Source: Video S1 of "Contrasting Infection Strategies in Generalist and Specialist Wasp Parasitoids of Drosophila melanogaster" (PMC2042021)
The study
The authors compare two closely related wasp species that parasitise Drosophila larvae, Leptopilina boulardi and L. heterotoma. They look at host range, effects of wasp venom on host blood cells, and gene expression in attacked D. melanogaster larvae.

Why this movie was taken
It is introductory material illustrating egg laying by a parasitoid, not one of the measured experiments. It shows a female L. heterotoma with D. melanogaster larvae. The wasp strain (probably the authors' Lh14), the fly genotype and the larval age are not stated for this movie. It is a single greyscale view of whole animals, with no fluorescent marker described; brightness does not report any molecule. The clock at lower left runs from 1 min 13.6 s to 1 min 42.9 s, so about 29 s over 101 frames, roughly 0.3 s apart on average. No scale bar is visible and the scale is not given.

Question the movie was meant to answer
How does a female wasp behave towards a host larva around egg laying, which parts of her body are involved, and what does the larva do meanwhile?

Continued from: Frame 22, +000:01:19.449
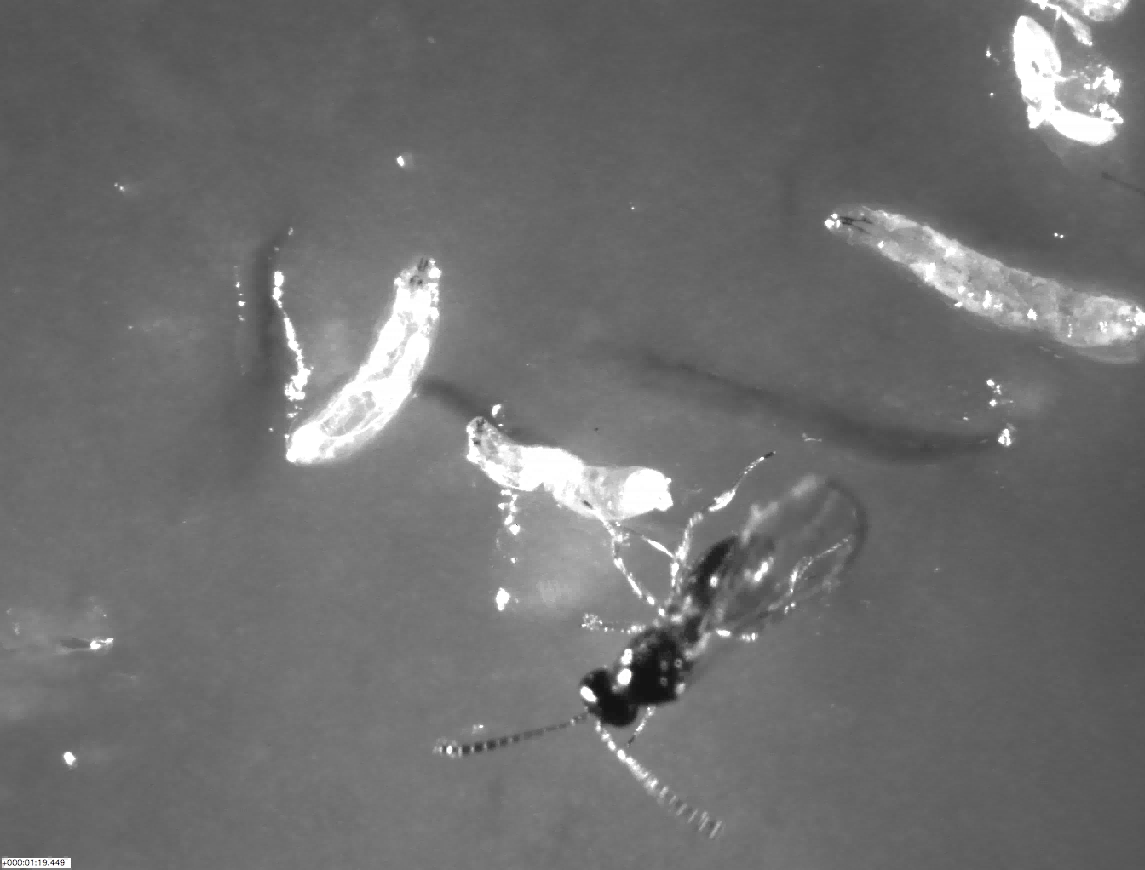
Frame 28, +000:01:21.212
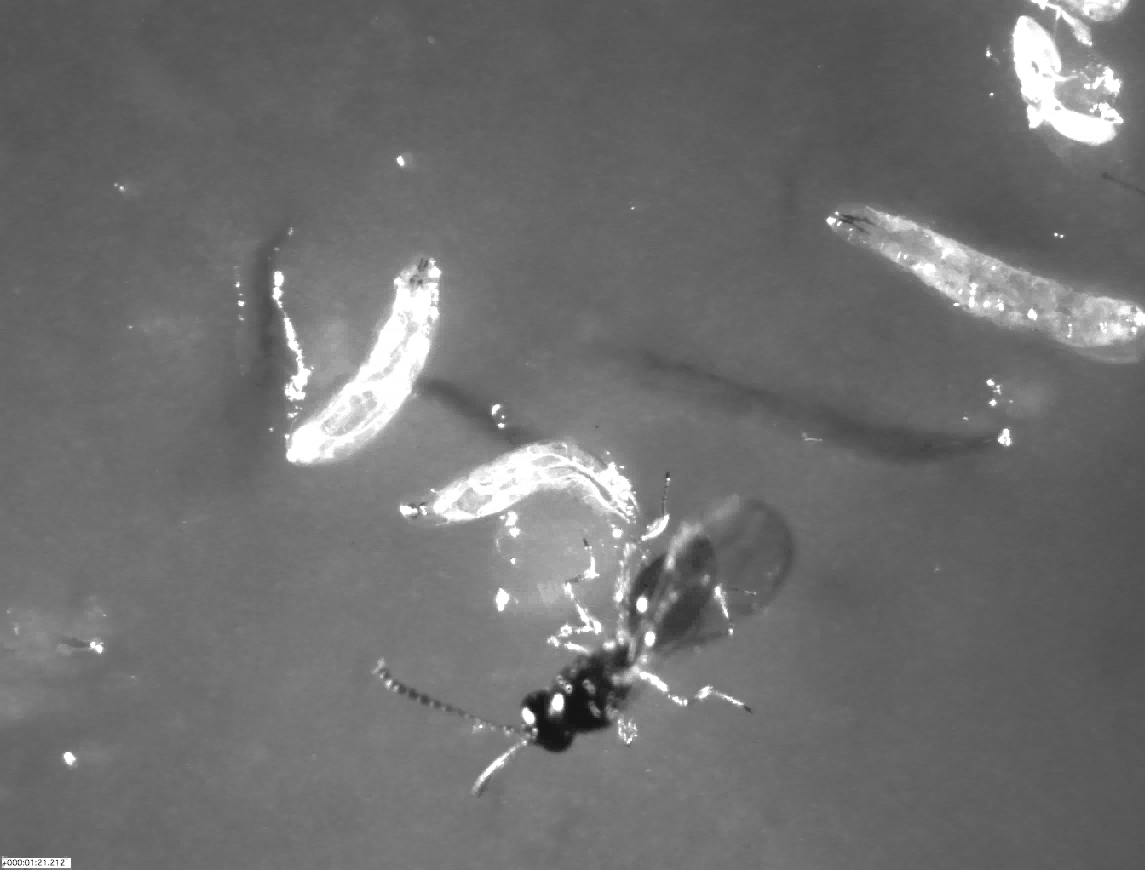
The female steps forward once, then stands almost still beside the host, whose hind end stays with her, so the two are probably still attached. The host first swings its hind end toward her rear legs, then sweeps its head to the same side, bending into an arch. After her step, the hind end tapers to a point by her hind leg and abdomen, as if pulled. From about 1:20.3 a hair-thin, dark, unjointed thread runs from that point to the underside of her abdomen. It is far finer than the leg beside it, which makes the ovipositor more likely than a limb, although a thread of fluid is possible.

Two tracheal trunks become clear, converging on the hind tip, so the larva has probably rolled its back into view. It then stretches its head end away from her while the hind end barely moves, probably an attempt to crawl off, and shows no paralysis. Her antennae sweep independently without touching it.

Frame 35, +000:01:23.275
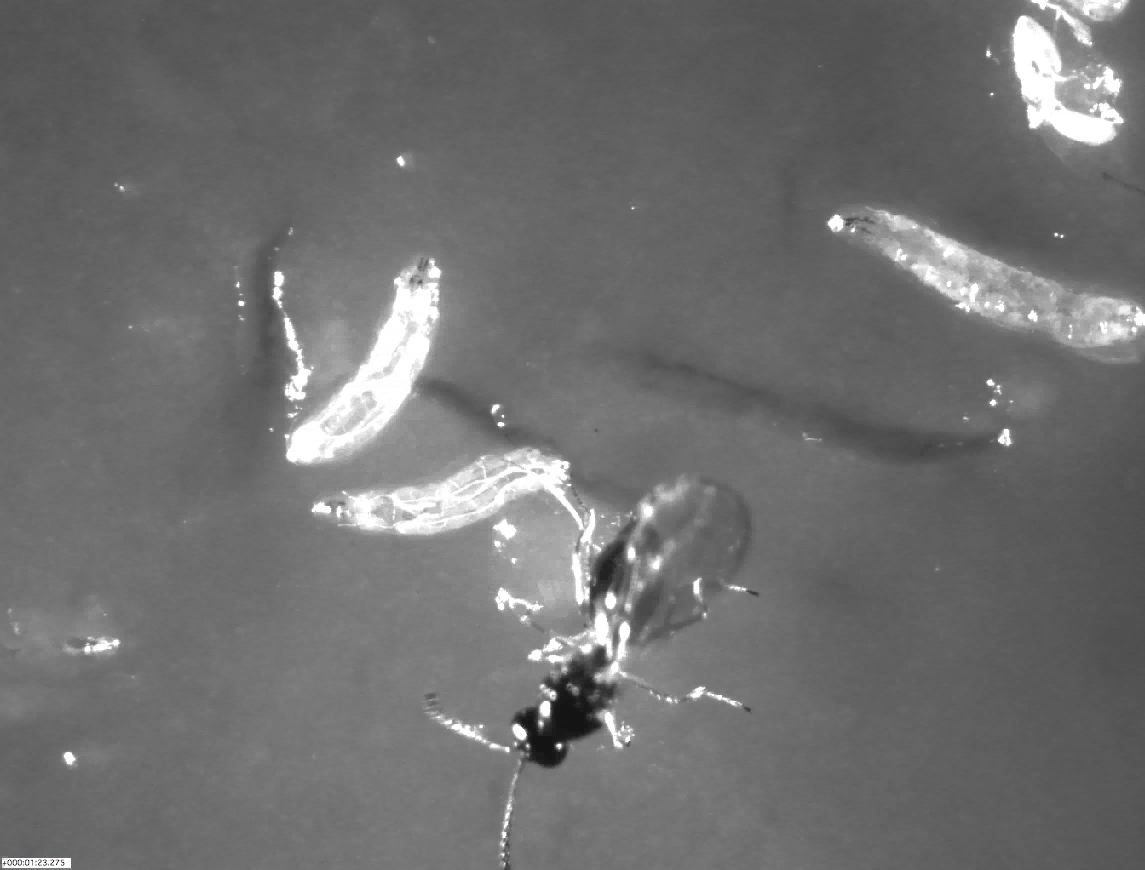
The host is now crawling away while the female's probable ovipositor still tethers it. Its head end reaches forward in pulses, pausing between them, and gains about a third of its body length in 1.8 s; the hind end follows. This fits crawling peristalsis, in which muscle contraction passes along the body wall, and argues further against paralysis. In attacks by the related *L. boulardi*, forward crawling is the most common larval response and is commonest when the rear is attacked (PMC3808285).

As the gap widens, a smooth, curved strand becomes clear. It does not stop at the hind tip: it leaves the underside of her abdomen, crosses the hind part of the larva and runs forward along its back, so the contact lies well ahead of the spiracles. Her hind leg, recognisable by its dark foot, lies beside it as a separate structure, which makes the ovipositor the best candidate. The tapered hind tip I described earlier was probably partly this strand. Whether its end is inside the larva cannot be seen.

The female stays nearly in place, but her abdomen and wings drift toward the host as it advances, suggesting that the larva is tugging her. In the last 0.3 s she extends a leg on the host's side, probably to brace or step. Egg transfer cannot be seen.

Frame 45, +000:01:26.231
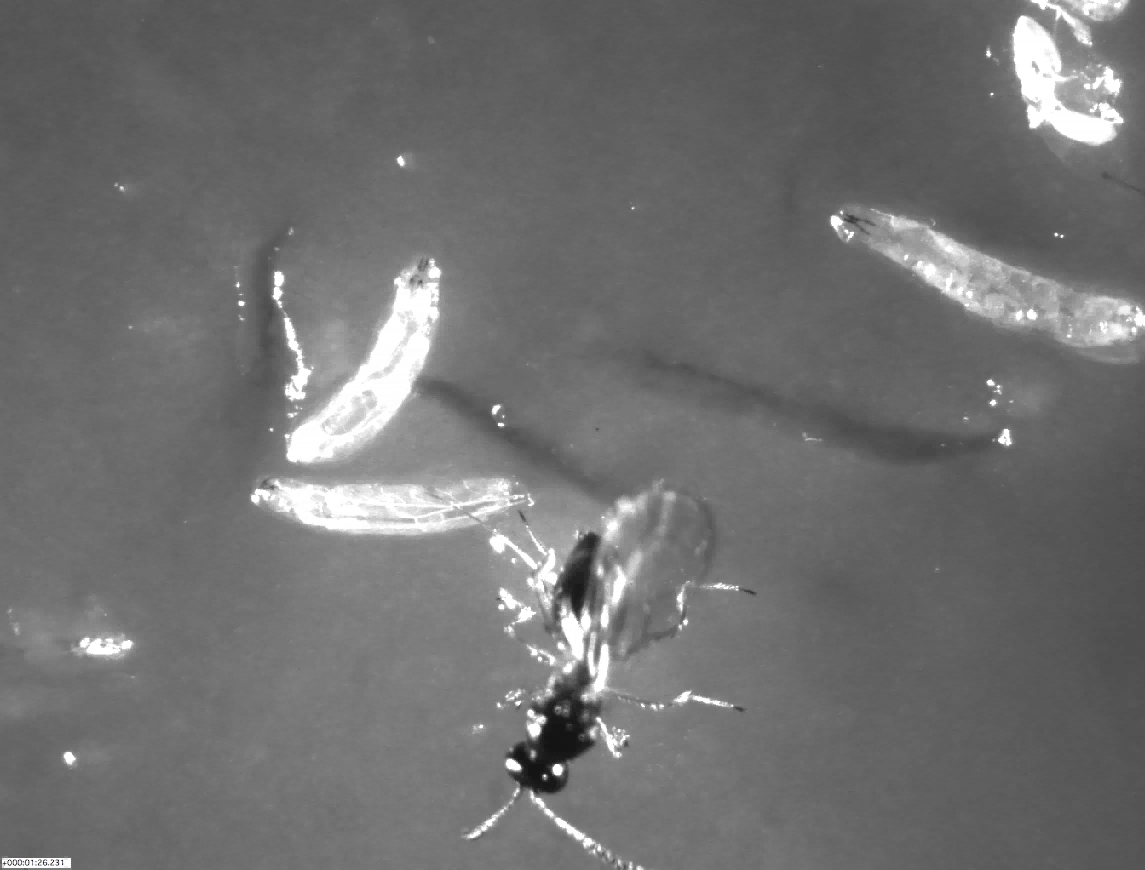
The host crawls on while still tethered, and the ovipositor-like strand is pulled straight. At first the strand bows between the female's abdomen and the larva; within about 0.3 s of her abdomen swinging toward the host it becomes a straight line, and it stays so. It crosses the larva's rear as a thin line over the paired tracheae and fades roughly a third of a body length ahead of the hind tip. Its shine varies along its length, so parts look like a leg, but it lacks the dark foot that ends each of her legs. Her hind leg, with such a foot, stands beside it near the hind tip.

The larva straightens and advances. Its head end gains about a quarter of its length and its hind end about a fifth, in lurches that suggest separate peristaltic strokes. Most of the hind end's advance comes in the first 1.2 s, and it slows once the strand is straight. A taut tether could be resisting it, although a pause between strokes would look similar.

The female's far-side feet stay planted as her abdomen swings, so she is probably following the host to keep the ovipositor in reach. Her antennae still sweep elsewhere. Whether an egg is passing remains unknown.

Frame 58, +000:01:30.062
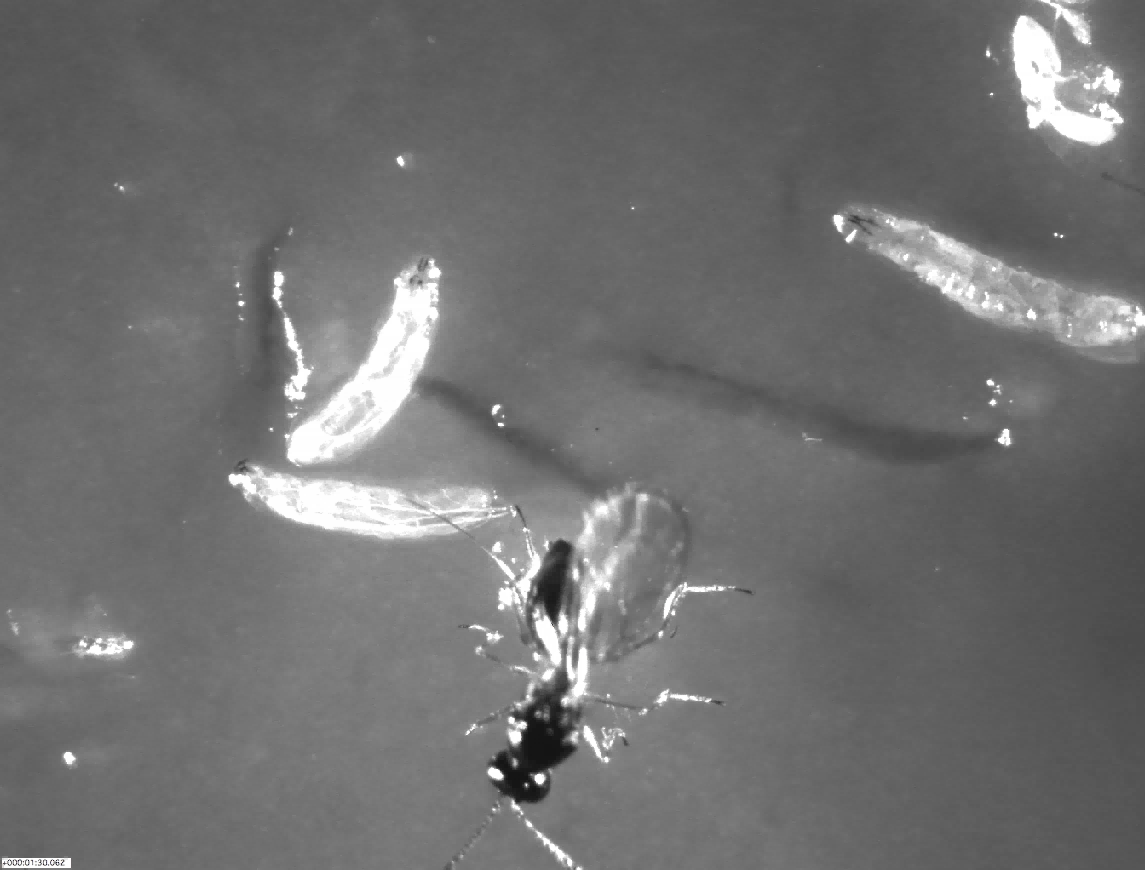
The host's advance comes to a stop, with the straight strand still joining it to the female. Over nearly 4 s the larva gains less than a tenth of its length. Its hind end moves forward in two more short steps, ending at about 1:27.7, and is almost motionless from about 1:29. Its head end still reaches forward, draws back, reaches again and tilts toward the neighbouring larva. This suggests resisted crawling, or a pause to search with the head, but not paralysis. A tether at full stretch, perhaps secured by the ovipositor clip, could be holding it.

The strand keeps the same course across the larva's rear, meeting it about a third of a body length ahead of the hind tip, which suits an ovipositor fixed at one site. A slender leg with a dark foot now rests against the hind tip itself, so the female has two separate contacts with the host.

The female's whole body, not just her abdomen, later drifts with the host by a similar distance. The larva could be tugging her, or she could be following to keep contact. Her far-side hind foot stays planted while near-side legs spread late on, probably to rebalance, and her antennae sweep without touching the host.

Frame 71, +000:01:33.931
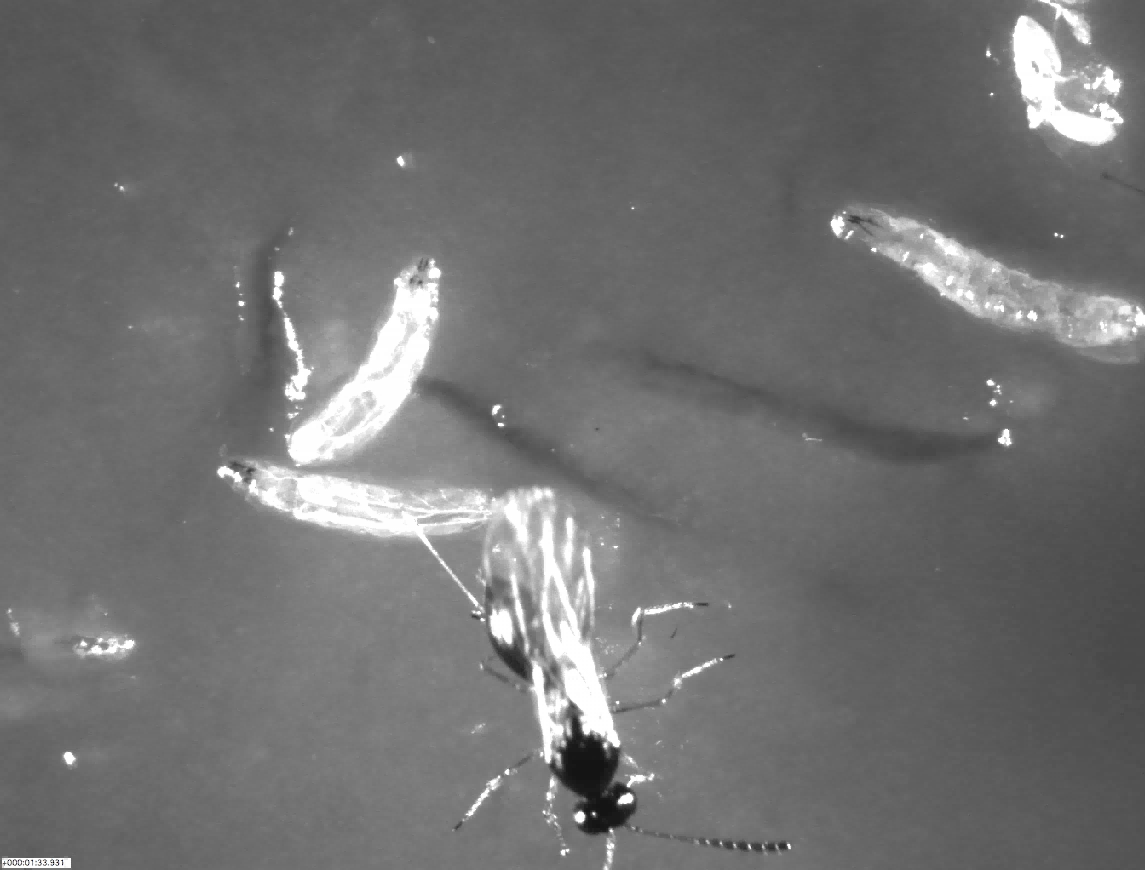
The female lets go of the host with one leg yet stays joined to it by the thin, straight strand, which now shows most clearly as a probable ovipositor. For about 3 s she makes only small adjustments. The jointed leg then lifts off the larva's hind tip and folds alongside the strand, and within about 0.6 s she pivots her head and thorax away while her wings close over her abdomen. With the leg out of the way, the strand runs uninterrupted from the larva's flank to the underside of her abdomen, where a *Leptopilina* ovipositor emerges. Neither its entry through the cuticle nor egg transfer is visible.

The host's hind end stays in place, moving by only about a hundredth of its length, while the head end repeatedly extends and retracts. It is therefore neither paralysed nor escaping. A hold through the strand could explain this, although her pivot does not visibly drag the larva. Her antennae still sweep away from it, so they are not guiding this contact.

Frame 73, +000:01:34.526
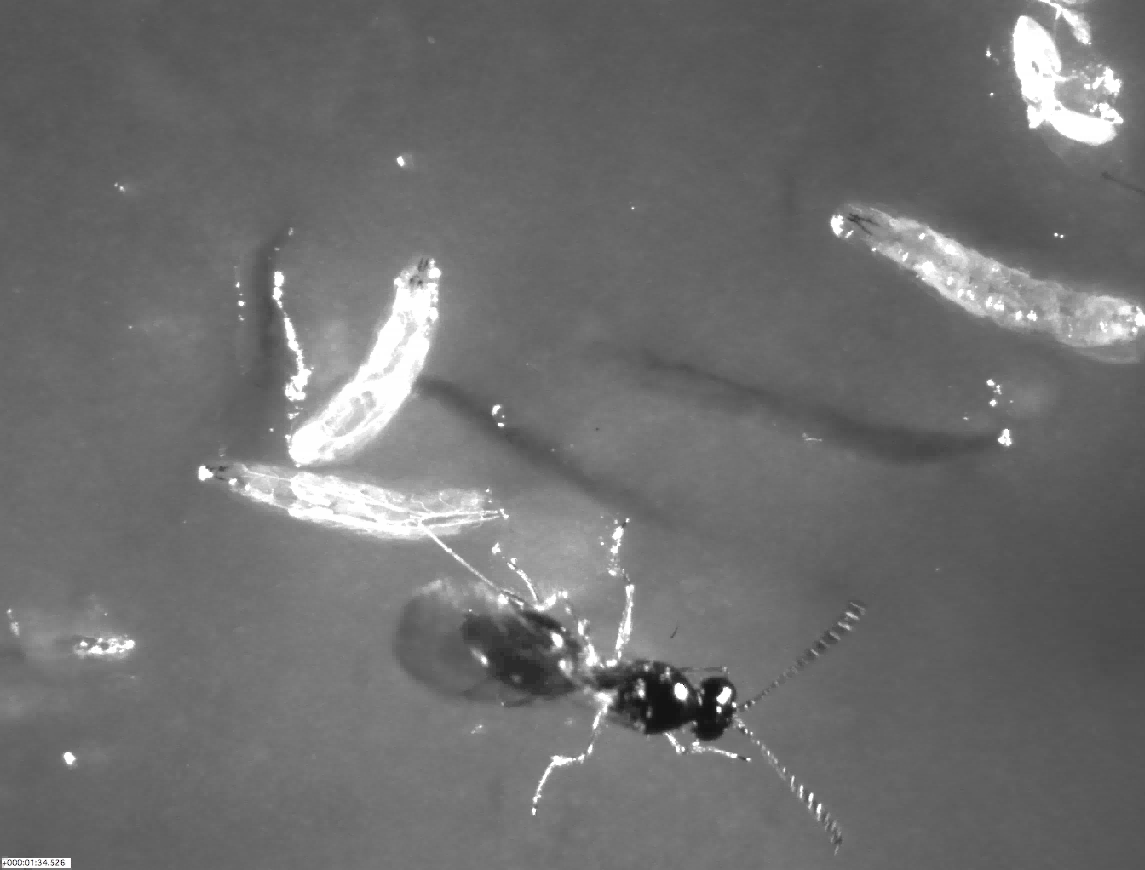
The female keeps her grip on the host through the strand while she turns her body around it, strengthening the ovipositor reading. In about 0.6 s she pivots roughly 50°, stepping her legs to new footholds, yet the strand still meets nearly the same place on the larva's flank and the underside of her abdomen. Its length hardly changes and it swings less than her body, so it behaves like a flexible link anchored at the cuticle. Three legs on the host's side now look separate from it, making a stretched leg less likely. The turn may ease twisting or prepare for withdrawal; egg passage is not visible.

The larva's hind tip, now uncovered, is free, and the strand joins well ahead of it. The larva stretches its head end forward by less than a tenth of its length while its rear stays put, without bending or rolling at this movement of the wasp. This is active reaching, perhaps against a clip hold, though slow crawling would look similar over so short a time. Her antennae spread ahead, away from the host.

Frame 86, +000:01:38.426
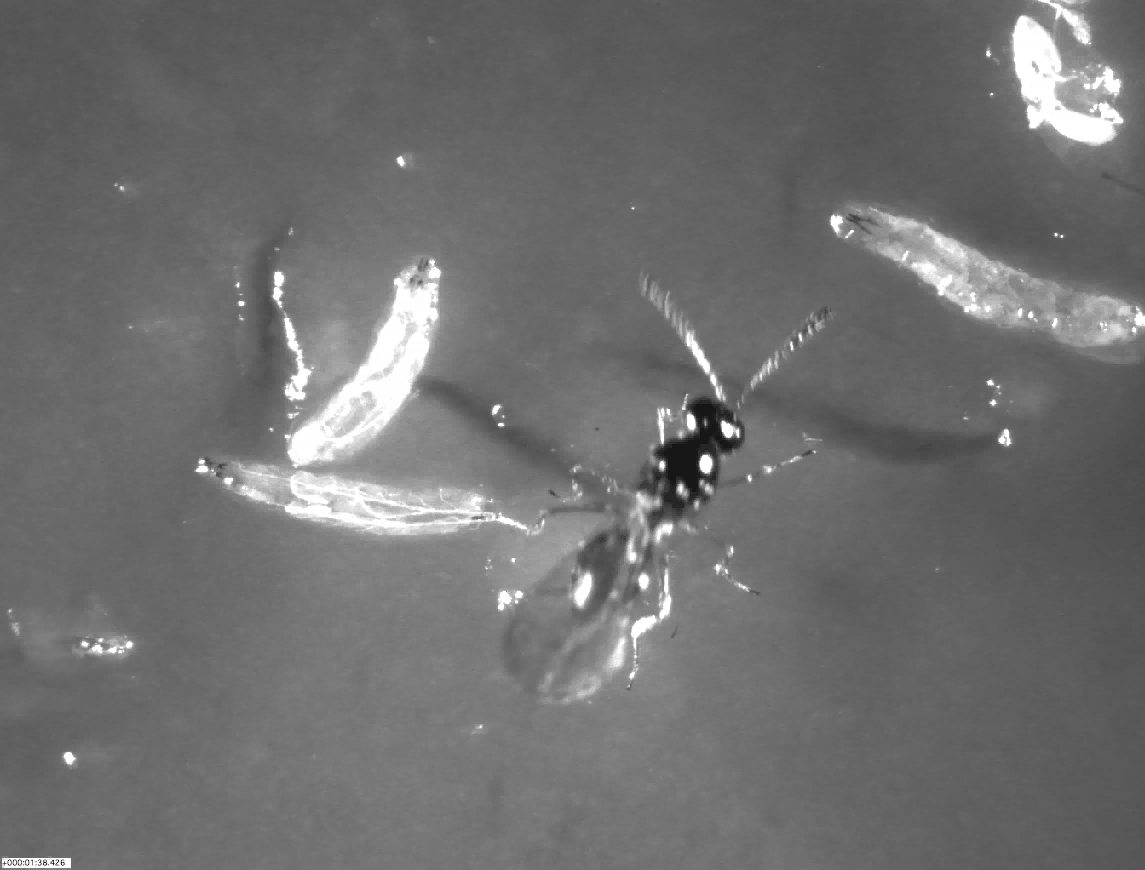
The female pulls her probable ovipositor out of the host here, after which only a leg keeps contact. For about the first 2 s, until 1:36.6, the thin strand stays fixed to the larva's flank while she turns her head away and her abdomen comes clear into view. She then swings sharply back, her body blurring, as a thick bright hind leg reaches the larva along the strand's path, and turns away again. This rocking could work a clip-held ovipositor loose, with the leg perhaps pushing the larva off. By about 1:37.5 the strand no longer joins the flank. At 1:37.8 a tapered rod without a dark foot points free beneath her while all six legs can be counted separately; it is probably the withdrawn ovipositor, and it is out of sight 0.3 s later. Blur and overlap hide the exact moment of withdrawal, and no egg is visible.

She next steps forward past the larva's rear, antennae raised ahead, while the foot of one bent leg still rests on its hind tip. The host barely advances and neither curls nor rolls, so losing the strand brings no immediate escape.

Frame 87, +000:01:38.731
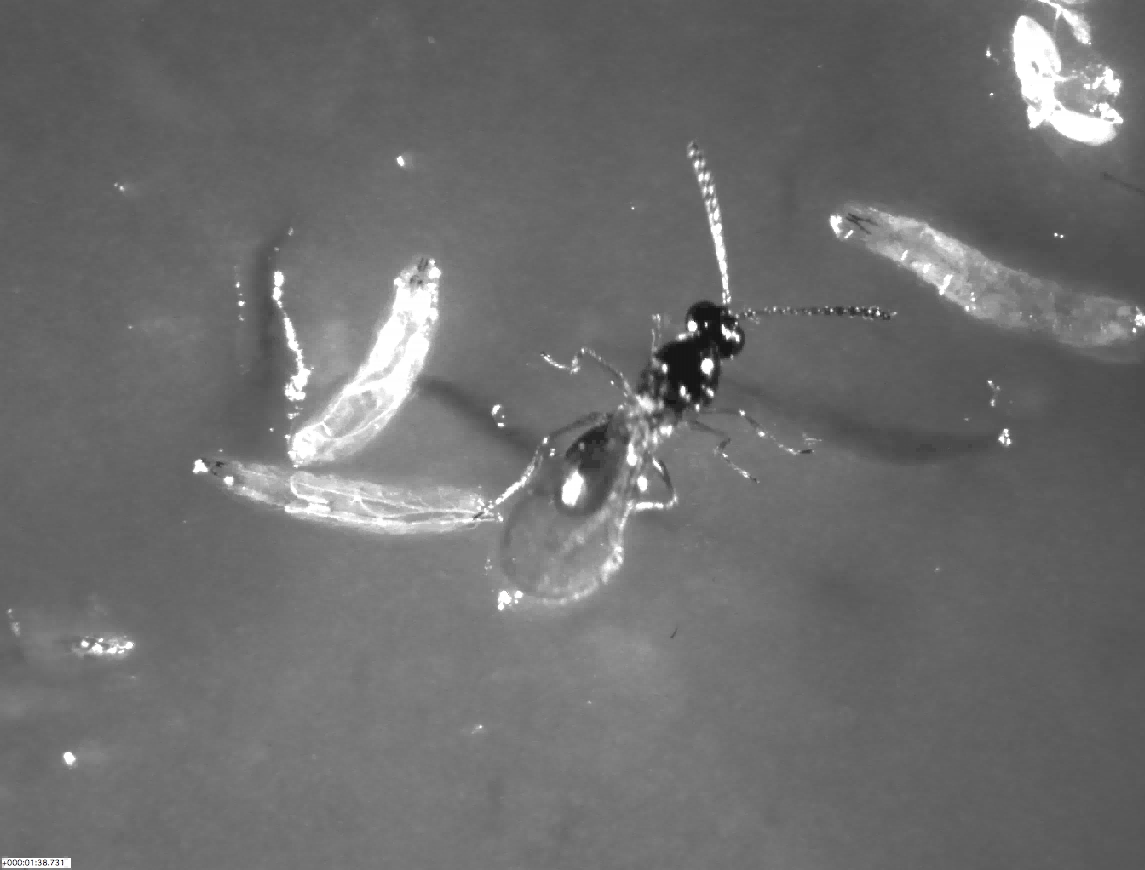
The female is walking away from the host, trailing one hind leg that still touches its hind tip. In about 0.3 s her whole body advances roughly half its length. A middle leg swings ahead and the opposite hind leg folds in, as in a walking step. No strand now links her abdomen to the larva, which supports the reading that the ovipositor has been withdrawn, although its underside remains hidden.

The trailing leg opens at its joints as she advances, its foot resting on the same hind tip. Claws could be caught on the cuticle, or the foot may simply not have lifted yet.

The larva's rear is not dragged toward her, so the leg exerts little pull. Its head end reaches forward only slightly, with no curling or rolling. Her antennae spread wide, one ahead and one sideways, probably searching the substrate as she leaves.

